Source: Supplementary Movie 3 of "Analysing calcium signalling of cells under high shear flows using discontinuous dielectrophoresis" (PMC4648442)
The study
The authors use dielectrophoresis (DEP), the motion of cells in a non-uniform electric field, to pattern suspended cells in a microfluidic channel (500 x 80 µm) and then expose them to flow-induced shear stress.

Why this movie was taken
It shows one of several operating conditions. HEK-293 cells in a low electrical conductivity sucrose/dextrose buffer were patterned with a 5 V peak-to-peak, 10 MHz signal for 120 s; the field was then switched off and the buffer exchanged for HEPES saline. Flow was then raised stepwise, in the protocol every 3 min, through 5, 10, 20, 40, 60 and 100 µl/min (1.75 to 35 dyn/cm2). Single transmitted-light view, inverted microscope, no fluorescent marker. The black interleaved bars are gold/chrome microelectrodes, about 40 µm wide with 40 µm gaps; the small round objects are cells. The printed label is the flow rate (10 µl/min in the first frame, 100 µl/min in the last). Scale bar 40 µm. No clock is printed. Whether these cells express TRPV4 is not stated.

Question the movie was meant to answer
What happens to the patterned cells, in number and position, as the flow rate changes with the field off?

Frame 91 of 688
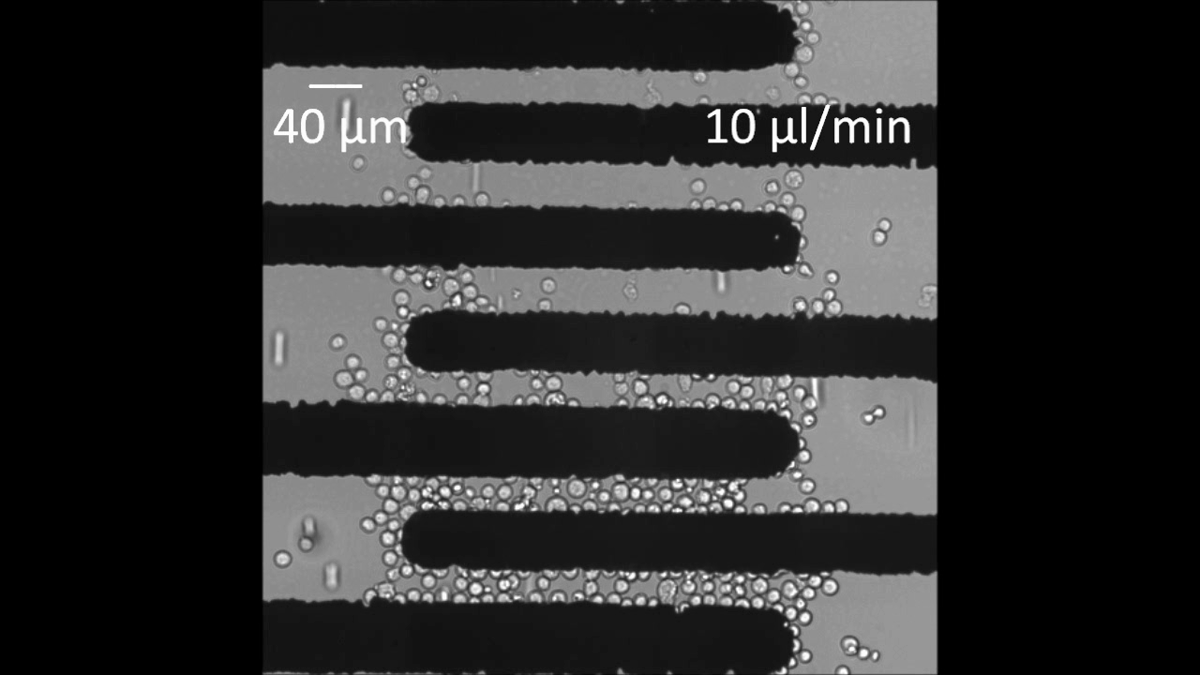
These are HEK-293 cells, a kidney-derived line that normally spreads on a surface but is rounded here, as expected after being put in suspension. At 10 MHz the field passes through an intact plasma membrane, so the ion-rich cytoplasm polarises more than the low-conductivity buffer and living cells are pulled to where the field is strongest. The cells lining the electrode edges and tips, and packing some gaps, record that positive DEP. Short chains probably reflect attraction between neighbouring polarised cells.

The field is now off, so cells stay only if their contacts with the floor, and perhaps with each other, resist drag. The experiment raises that drag stepwise, and at 10 µl/min the shear is about 3.5 dyn/cm2. The attachment is probably young and weak, non-specific or early integrin-based, since I see no flattened, spread cells.

Most of the pattern is still held. Occupancy is uneven: gaps at one end of the array are crowded while those at the other are sparse, perhaps because the first electrodes met during loading captured most cells. Streaks running across the electrodes are probably unattached cells blurred by motion, giving the flow axis. A few pale, irregular, granular bodies may be damaged cells; shape alone cannot establish viability.

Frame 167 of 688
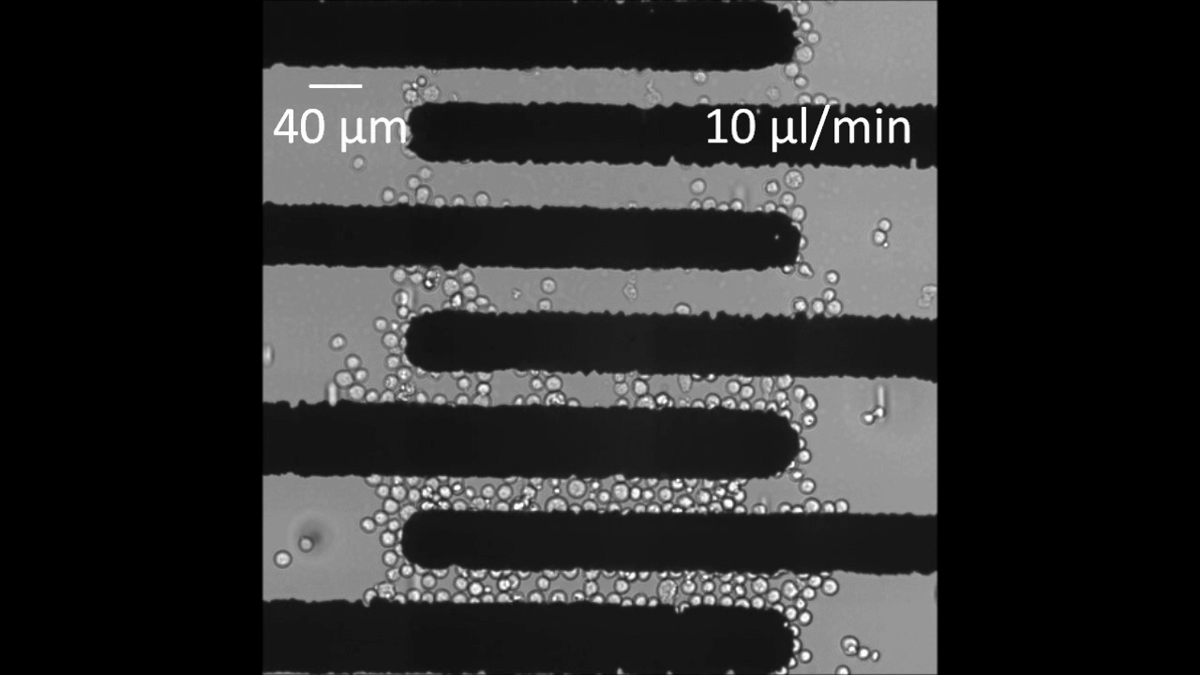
Nearly all the patterned HEK-293 cells hold against about 3.5 dyn/cm2: the cells along the electrode edges, at the tips and in the crowded gaps stay put, with no detachment or rolling. Even the isolated pairs beyond the tips stay, so shelter from crowding is not required at this shear. For a rounded cell about 10 µm across, the drag is roughly 0.3 nN. Single adhesion bonds typically fail at tens of piconewtons, so each cell is probably held by many weak contacts, though the movie cannot say whether these are integrins or non-specific.

One exception is a bright, elongated refractile body among the cells of a crowded gap, which slowly pivots by more than half a micrometre. It probably lies over other cells, with little grip on the floor.

Unattached cells stream past from the crowded toward the sparse end, advancing roughly 65 µm every two frames. That is about the speed expected close to the floor in real-time video, so this stretch probably spans only seconds. None visibly joins the pattern, consistent with the field being off. The held cells show no sign of spreading. A tapered cell beside one tip keeps its outline, while another near a tip looks drawn out only because a passing cell overlaps it.

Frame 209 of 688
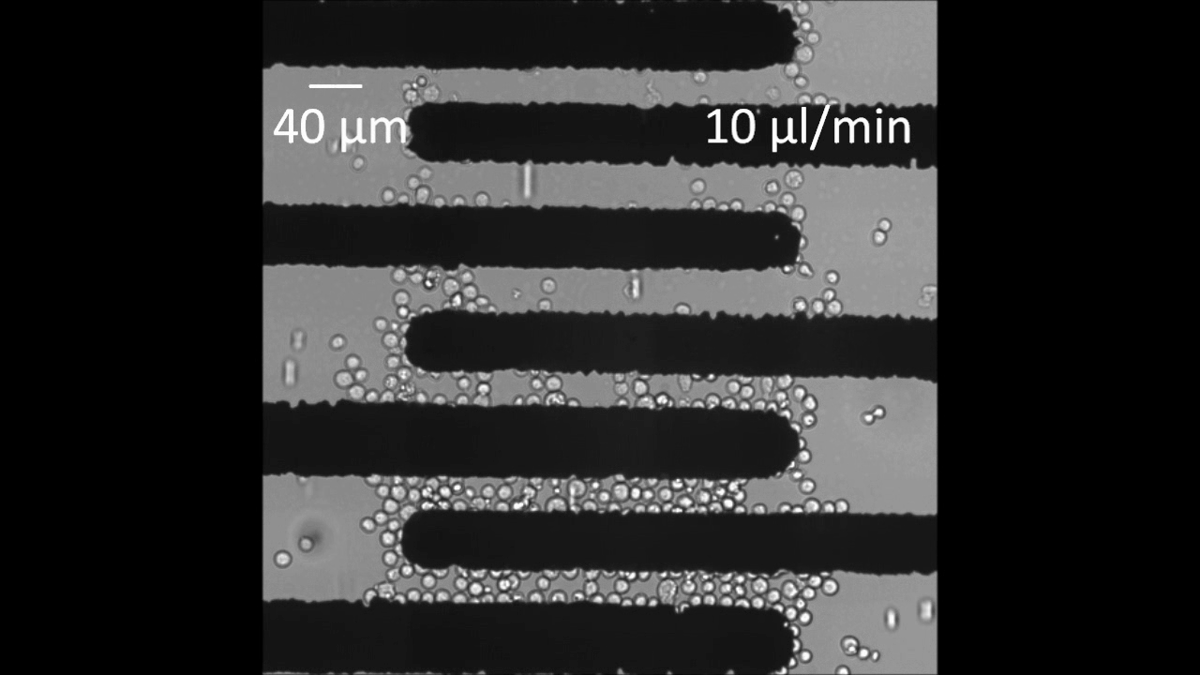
Nearly all the patterned HEK-293 cells still hold at about 3.5 dyn/cm2, with no loss or rolling along the sparse edges, among the isolated pairs or in most of the crowded gaps. For these cells bonds probably re-form as fast as they break, or the load per bond is small. The elongated refractile body in a crowded gap behaves differently: it keeps turning slowly and edging downstream at a steady load, so its weak contacts are yielding gradually. Slow failure of a poorly seated body therefore does occur, and the short stretch shown cannot say how far it would go. Strengthening over time is possible but untested until the flow rises.

Unattached cells cross directly over or beside held ones, including single cells near the electrode tips, yet the held cells reappear in place, still round, and the passers move on. They probably travel above the attached layer, or touch too briefly for cell–cell adhesion to form; cadherin bonds generally need longer contact.

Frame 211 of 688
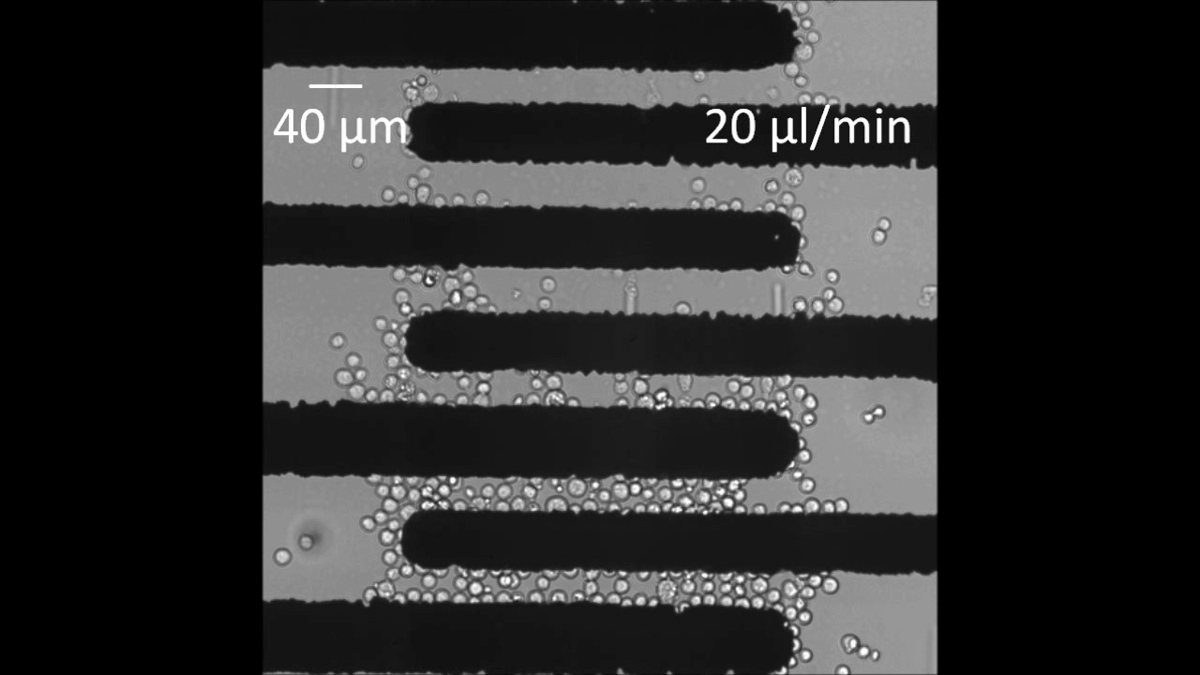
The patterned HEK-293 cells now face 20 µl/min, which doubles the wall shear to about 7 dyn/cm2 and the drag on each cell to roughly 0.6 nN. Most still hold, along the sparse edges, in the isolated pairs beyond the tips and in most crowded spots, so their adhesions had some reserve at 10 µl/min. The weakest have already failed: the elongated refractile body that was slowly pivoting is gone from its crowded gap, and two refractile bodies at the edge of another electrode have left view, either carried off or moved over the opaque metal. These are the bright, high-contrast objects, probably perched above the floor layer with few contacts.

Held cells in the open gaps sit a little further downstream, typically by about half a micrometre and by almost 2 µm at most, while the electrodes have not moved. They probably lean or stretch over contacts that stay fixed. In an exposed cluster, a small bright body also lies further across the larger cell it rests on. Passing cells leave longer streaks and advance about twice as far per frame.

A kinked strand on a pale granular body in a sparse gap now looks straighter. It is probably loose material from a damaged cell, pulled by the flow.

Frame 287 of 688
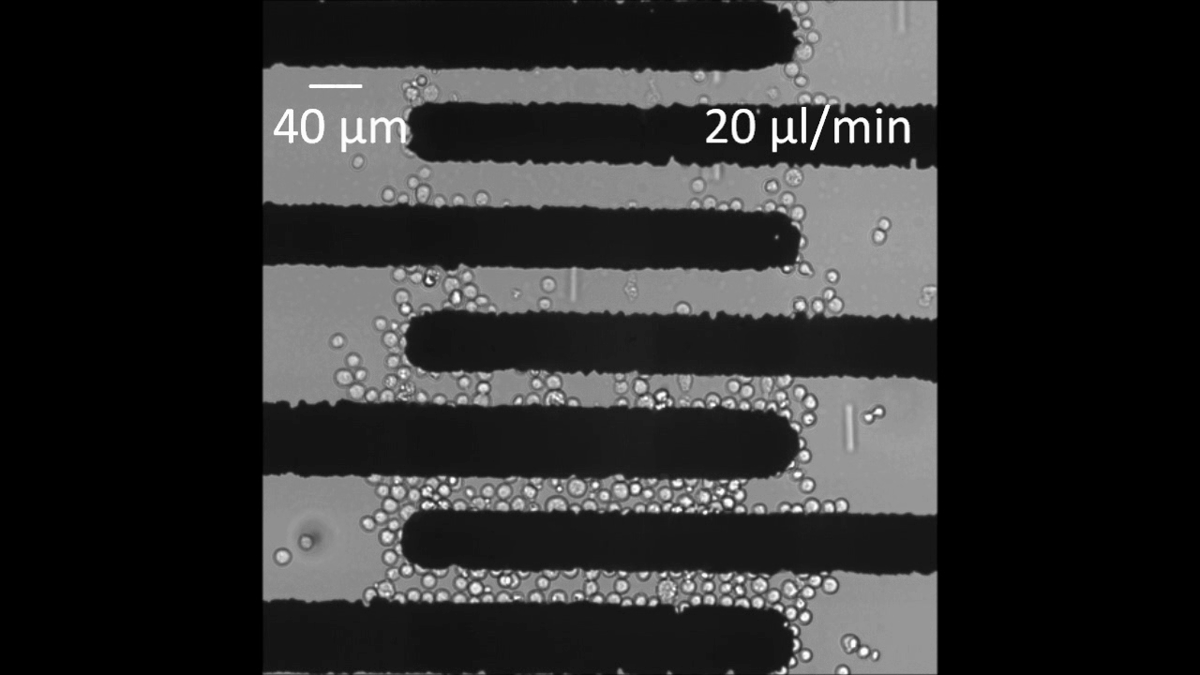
The remaining patterned HEK-293 cells sustain about 7 dyn/cm2 without visible delayed failure over the stretch shown. I can match the held cells in the crowded gaps, along the sparse edges and beyond the tips, with no loss, rolling or rearrangement. The small downstream lean that came with the increase has not grown measurably, so here it is a completed adjustment rather than fast continuing creep. The isolated pairs also keep their orientation, suggesting that they are anchored firmly enough not to pivot in the flow.

A few tapered cells, including one beside an electrode tip, keep the same outline throughout, so their shape is not a passing overlap; nor is it progressing under this load. The granular body's strand stays attached. Unattached cells still streak past without visibly joining or dislodging held ones. At their speed, the stretch probably covers only seconds, so failure over the minutes of the full step is untested, as is whether adhesions strengthen or simply started with ample reserve.

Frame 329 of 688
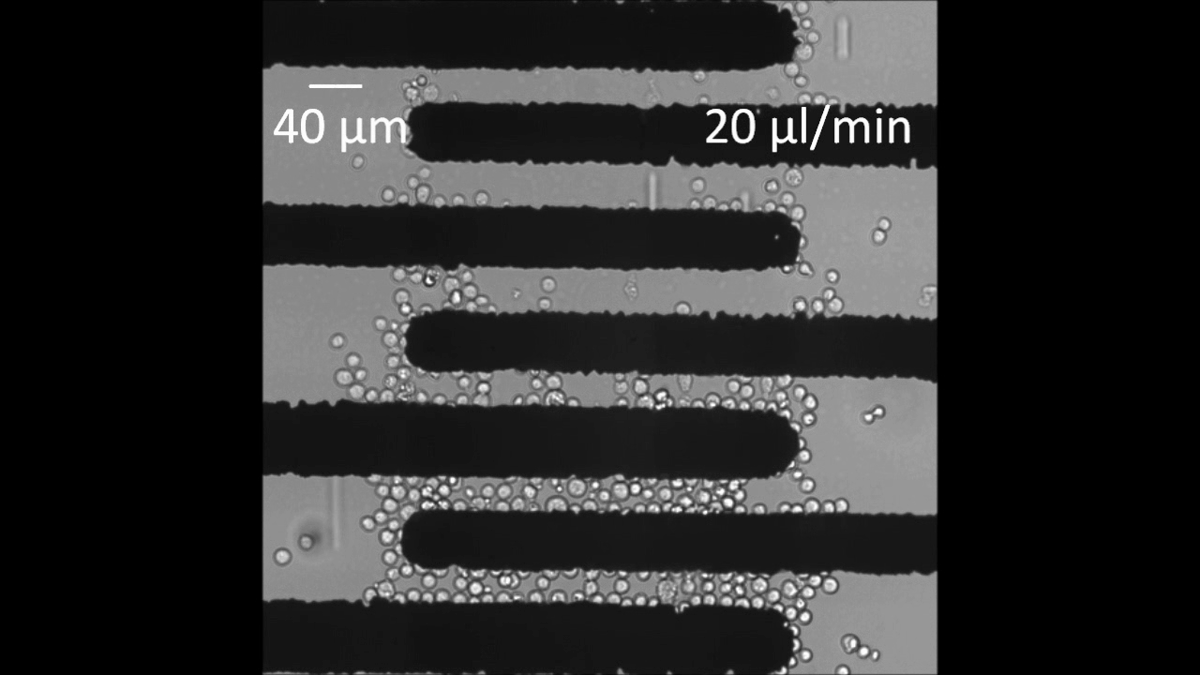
The patterned HEK-293 cells did not visibly change: at a steady 7 dyn/cm2 or so, their adhesions still balance the drag. I can match the cells in the crowded gaps, the sparse edge cells and the isolated pairs, with no convincing loss, sliding or rolling. Even the pale granular body stays anchored with its outline intact after a passing cell crosses it, so holding on here need not require a healthy, active cell. That leaves passive, non-specific sticking as a real possibility alongside integrin bonds.

The held cells also keep their size and rounded outline, with no obvious swelling, blebbing or spreading. Sustained shear is therefore causing no gross volume change or membrane damage that this view can resolve. It cannot exclude a calcium response, which would be invisible without an indicator. Unattached cells keep arriving as streaks, and since none visibly leaves the pattern here, they probably come from upstream.

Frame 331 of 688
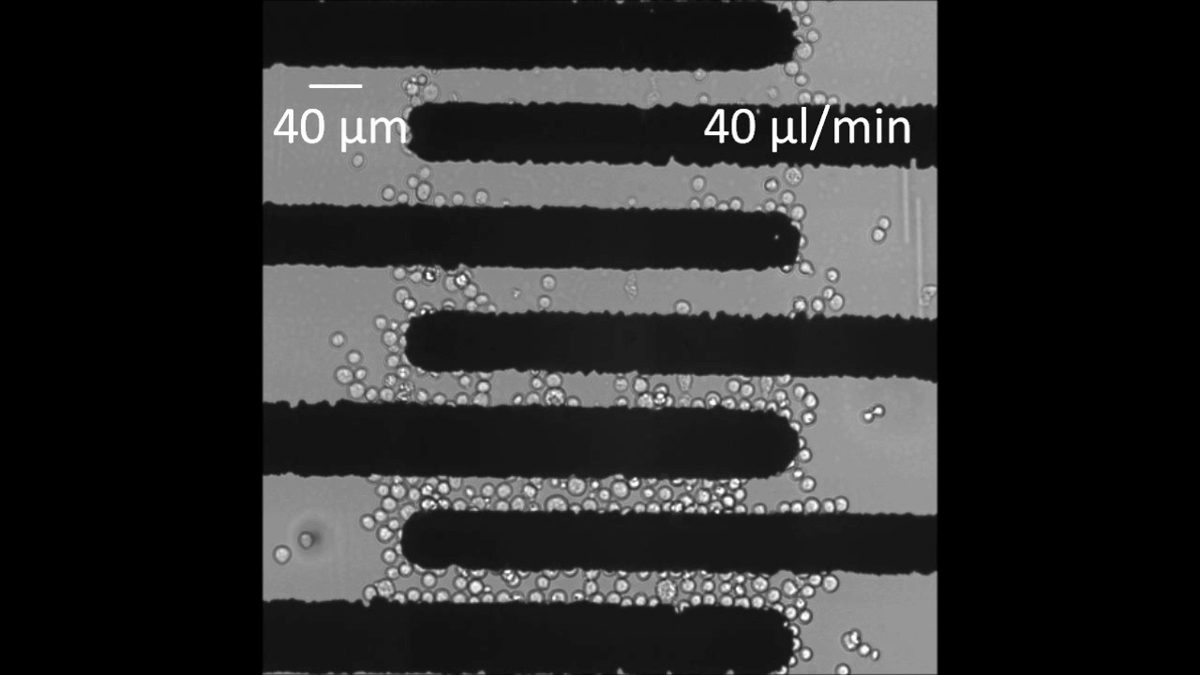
Doubling the flow to 40 µl/min raises wall shear to about 14 dyn/cm2 and drag to roughly 1.2 nN per cell, and the HEK-293 adhesions now yield slightly without general failure. Nearly all patterned cells remain, but those in the open gaps sit further downstream, typically by about 0.7 µm and by 2 µm at most, while the electrodes have not moved. This repeats the lean of the previous step: cells probably tilt over their contacts, or stretch membrane tethers, until the load is balanced. A lone cell outside the array is just beginning to taper on its upstream side.

One refractile cell in a small cluster has moved about 15 µm and lodged over neighbours at the electrode edge, and another in a crowded gap has left its place. In an exposed cluster beyond a tip, a small bright body has shifted toward the downstream side of the larger cell carrying it. The neighbours of these objects largely stay, so adhesion varies, and the movers are again those that seem to rest on other cells.

The shifts and the granular body's thread all point from the crowded toward the sparse end, the way loose cells travelled at lower flow. If loading ran that way too, early capture would explain the uneven occupancy.

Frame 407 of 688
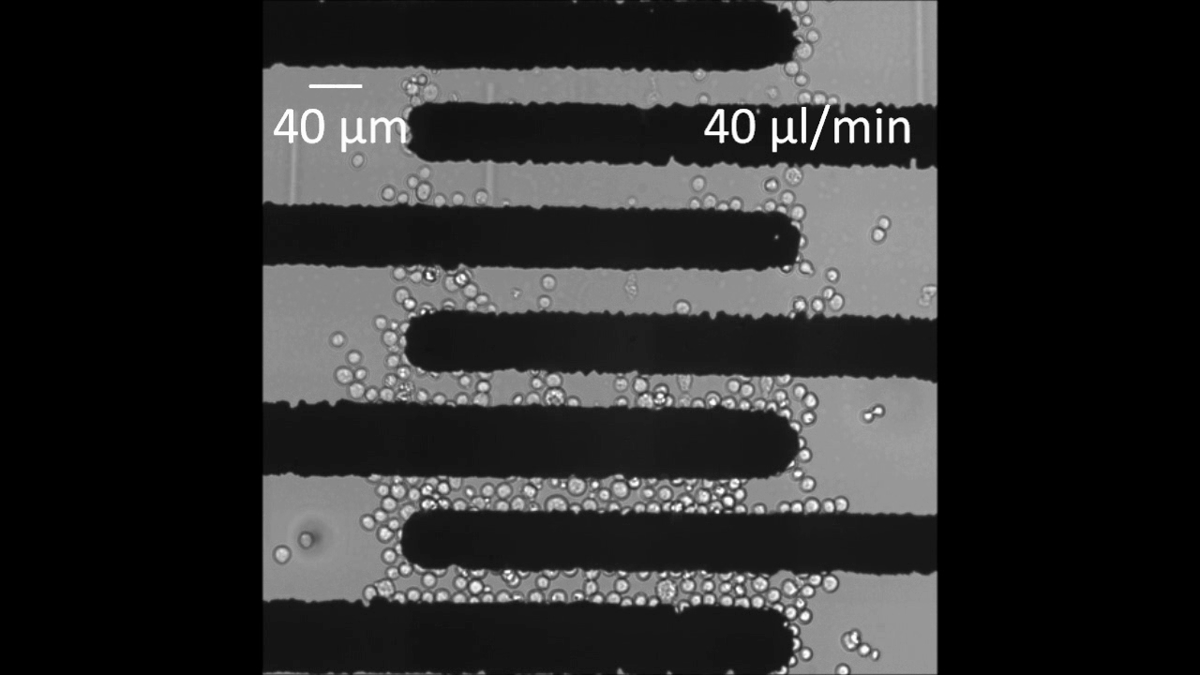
Most patterned HEK-293 cells have settled at about 14 dyn/cm2: after the shift that came with the step, their adhesions hold without further yielding. I can match the cells in the crowded gaps, at the electrode tips and in the isolated pairs, with no loss or rolling.

The refractile cell that lodged over its neighbours is not settled. It edges downstream at a steady pace, by about 0.8 µm over this stretch, while the cells around it move less than about 0.1 µm. Its contacts, probably with other cells rather than the floor, are failing or stretching bond by bond under a constant load.

For the other cells the lean has not grown. In neutrophils, membrane tethers pulled with enough force keep lengthening (PMC8230032), so a shift that stays fixed fits better with cells tilting or deforming slightly over firm contacts; I now favour that over tether stretching for them. The picture jumps where the label changes and the stretch between is probably only seconds, so how fast the shift developed is uncertain.

Unattached cells still stream past as long streaks without dislodging held ones. Whether adhesions strengthen remains untested.

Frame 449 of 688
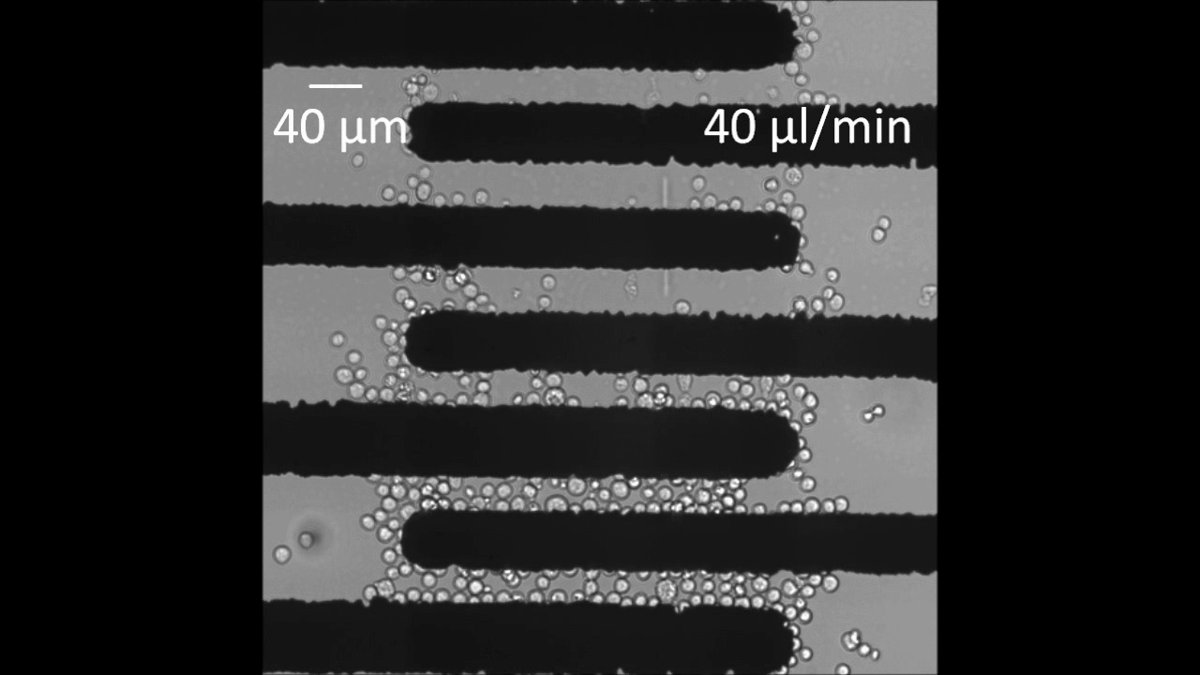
Apart from one cell, the HEK-293 pattern did not visibly change. At a steady 14 dyn/cm2 or so, adhesion still balances drag, and I can match the cells at the electrode tips, in the crowded gaps and in the exposed groups beyond the tips, with no loss, rolling or further lean.

The relocated refractile cell keeps creeping downstream and has now gone about 1.3 µm during this hold. Its new contacts slow it but do not stop it, so weak adhesion can fail gradually at constant load as well as when the flow rises.

The held cells remain rounded. If the protocol timing applies, flow has run for roughly ten minutes, and spreading of suspended cells commonly takes longer, so this roundness does not rule out early integrin attachment. It does mean that the cells are resisting shear without flattening to reduce drag.

Unattached cells still pass occasionally without visibly joining or dislodging others. The opaque electrodes hide any cells directly above them, so retention can be judged only in the gaps and beyond the tips.

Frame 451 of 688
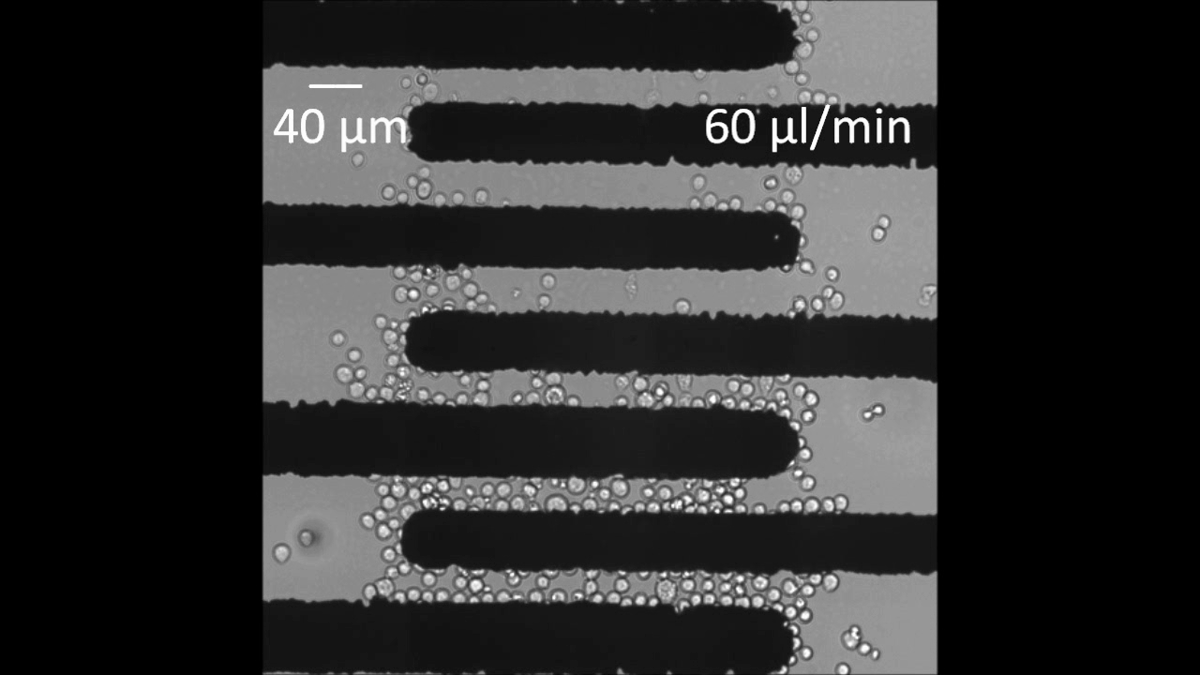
At 60 µl/min, wall shear rises to about 21 dyn/cm2 and drag to roughly 1.8 nN per cell, and the weakest HEK-293 contacts give way. The refractile cell that had been creeping over its neighbours is gone, leaving the paler cell beneath it in clear view. Another refractile cell has gone from a crowded gap, a granular cell and a small bright body have gone from a cluster near a tip in the sparsest gap, and a small body has left an electrode edge. Each either detached or moved over the opaque electrode downstream. Elsewhere a refractile cell beside a tip has advanced about 8 µm past the round cell it touched, and a round cell newly stands in the open part of that gap, probably having come off the electrode edge.

Most cells remain, so firm floor adhesion still exceeds the load. Those in the open gaps again sit further downstream, typically by about 0.7 µm and by less than 2 µm, the third such shift with a flow increase. A few exposed cells have also become visibly tapered, narrow upstream and broad downstream, so drag is now stretching them over fixed contacts. Selective yielding fits uneven adhesion between cells, with perched ones weakest, rather than collapse of the pattern.

